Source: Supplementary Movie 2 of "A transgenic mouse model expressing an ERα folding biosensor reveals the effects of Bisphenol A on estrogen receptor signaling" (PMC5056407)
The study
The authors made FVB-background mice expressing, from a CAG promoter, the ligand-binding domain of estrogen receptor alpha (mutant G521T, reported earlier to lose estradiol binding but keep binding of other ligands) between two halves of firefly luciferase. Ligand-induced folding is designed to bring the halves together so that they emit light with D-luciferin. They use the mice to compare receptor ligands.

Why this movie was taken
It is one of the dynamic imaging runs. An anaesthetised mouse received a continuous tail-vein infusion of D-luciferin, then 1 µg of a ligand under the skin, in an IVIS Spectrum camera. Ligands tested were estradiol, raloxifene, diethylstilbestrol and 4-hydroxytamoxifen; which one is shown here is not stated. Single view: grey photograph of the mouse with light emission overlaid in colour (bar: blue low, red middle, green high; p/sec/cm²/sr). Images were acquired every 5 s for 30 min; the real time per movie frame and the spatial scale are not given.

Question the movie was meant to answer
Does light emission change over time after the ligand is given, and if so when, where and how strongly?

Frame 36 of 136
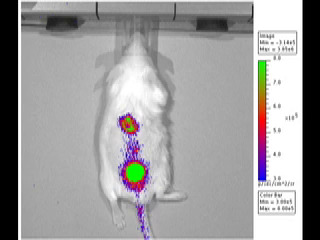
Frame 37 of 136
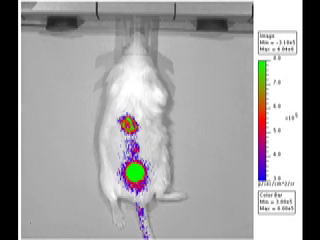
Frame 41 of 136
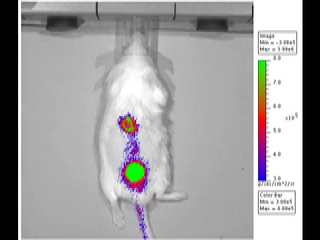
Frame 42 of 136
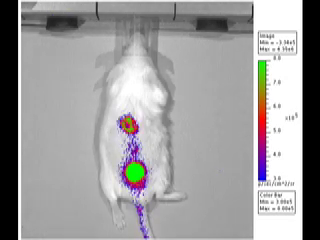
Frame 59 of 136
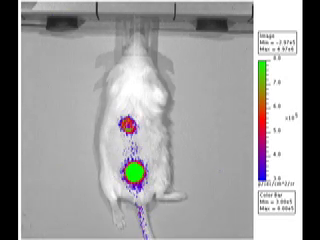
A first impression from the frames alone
Lower source runs on its own delayed clock: same peak on the way up and down, very different body around it. Seen: at a printed maximum near 3.3-3.4e6 on the rise (about frames 23-27) the upper focus, bridge, perineal wedge and tail are all strong. At a similar maximum on the fall (frame 93) they are almost gone and the lower core looks slightly narrower. The lower source also peaks about 40-50 frames after the other tissues. Inference: it is not simply following circulating luciferin or a body-wide ligand level. A slow compartment fed by the blood fits best, for example luciferin excreted into bladder urine and feeding sensor in the wall. A reproductive organ with slower ligand-driven folding is the alternative. If this region is used to quantify ligand response, excretion kinetics could pass for receptor kinetics.

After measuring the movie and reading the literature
Late lower glow may be a drug-injection spot
The lower glowing spot does peak long after the rest of this one mouse, and its time course matches the slow 4-hydroxytamoxifen curve that the paper already plots, so a skin site injected with that ligand is a better explanation than luciferin collecting in the bladder, although the bladder is not excluded.

What could not be tested comes first: no labelled injection map, drained bladder, vehicle run or constitutive-luciferase mouse is supplied, so the cause of the delay is inferred.

The pattern itself is real in this one mouse. At equal printed maxima on the way up (frame 27, 3.42e6) and down (frame 93, 3.43e6), 4 of 4 other regions are much dimmer on the fall: upper focus about threefold and tail about ninefold by visible signal, wedge and bridge almost or wholly below threshold. They peak at frames 18-22. The lower maximum peaks at about 62-76 and its clipped area at 57 on a broad plateau. Plotted together, lower maximum and upper focus make a wide loop.

The first reader preferred luciferin in bladder urine. A ligand depot under the skin fits better. Fig 4b plots E2, DES and 4-OHT together, with a late 4-OHT peak and a shared step. Anchoring that step to the movie break, the lower source matches 4-OHT at r=0.984; 4 of 6 assignments, all those moving 4-OHT elsewhere, fail. With offset and scaling both free, the same pairing returns r=0.984 and puts frame 100 at point 140, near the anchor of 142. That fit is loose, and it does not tell DES from E2 for the other foci. In Movie 1, light is centred on 2 of 4 skin marks and the other two stay dark. Late in the main movie the lower source has a dim centre and the upper focus is a C, as a mark or bleb could cause.

Several results count against this. In Movie 3, only 3 of 6 lasting patches sit on marks; the brightest is well off its mark and two lie in the flanks. Flank light there fades as lower midline light rises, as excretion might look. Lower marks lie near the bladder region in 4 of 4 mice. An opened BPA-treated mouse shows a hot low-midline spot (Fig 6f). Radiance disagrees (5.9e6 against 2e7), and Methods do not mention several ligands per mouse. I put the depot at about 70% and the bladder at 20%.

Either way, the delayed curve is very probably already plotted, as 4-OHT. What remains is a caution: tail and body light fade during nominally constant infusion and the tail recovers after the break (81 to about 650) while the lower core keeps shrinking. Published times may mix substrate and receptor kinetics; light leak is not fully excluded. Site-labelled originals, swapped ligand positions, bladder drainage and a constitutive-luciferase mouse would decide.

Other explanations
A. Luciferin in bladder urine feeding sensor in the wall: ~20%. For: position; excised bladder carries sensor signal in Fig 3e,f; Fig 6f shows a hot low-midline spot in an opened BPA-treated mouse, organ unlabelled there; in Movie 3 flank light fades while lower midline light rises, as kidney-to-bladder passage could look. The lower marks lie roughly over the bladder region in 4 of 4 mice, so position alone cannot separate the two. Against: tight centring on the marks in Movie 1 (2 of 2 lit marks), ring with dim centre, match to the 4-OHT trace. A bladder-wall response inside the authors' ROI is not excluded.
B. Reproductive organ with slow folding: ~5%. Against: weak testis/ovary signal in Fig 3e,f and the same spatial evidence.
C. Clipping or label misreading makes the lag: ~3%. Against: clipped area and printed maximum both peak late while 4 of 4 other regions fall.
D. Falling luciferin supply shapes every curve; compatible with the best reading and A. For: after the break the tail goes 81 to ~650 and the wedge 20 to ~457, while lower >8e5 area falls 139 to 112 by frame 115. Against: light leak in frames 101-104 and leftover background are not fully excluded; the upper focus hardly rises (655 to 692).

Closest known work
Nearest: PMC5056407 (opened, source): Fig 4b has the same late 4-OHT trace beside early E2 and DES. It does not label the movie or discuss luciferin decline. Left as new is only the possible substrate confound, untested.
PMC5660082 (opened by search terms): split-luciferase GPCR sensor mouse; no bladder or urine passage found.
PMC4161938 (opened by search terms): states that biodistribution studies found high luciferin in liver and kidneys, so tissue-specific substrate supply is known; no ligand depots.
PMC3066234 (opened by search terms): ODD-luciferase mouse with kidney and abdominal background; no bladder passage found.
PMC2910476 (abstract opening only): timing after luciferin depends on tissue access; tumours.
PMC3429467 (abstract opening only): related ER-coactivator sensor, not this mouse.

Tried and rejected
Naming upper = DES and middle = E2: the anchored fit favours it slightly (0.981 vs 0.958), the free fit does not; dropped. Movie 1 position as proof against bladder: weakened, because the lower marks lie near the bladder region. Movie 3 as clean support: 3 of 6 patches off the marks. One-to-one frame timing with Fig 4b: fits the fall, not the rise. Absolute radiance: fails (5.9e6 vs 2e7). Movie 1 spots against Fig 4a: poor and not specific (left r 0.73 RAL, 0.90 DES; right -0.02 RAL, 0.73 DES). Tail against Fig 4b: best r 0.77. Frames 101-104 are light contaminated. Movie 3 as 50-frame repeated passes: seen by eye; the pixel check did not show it.

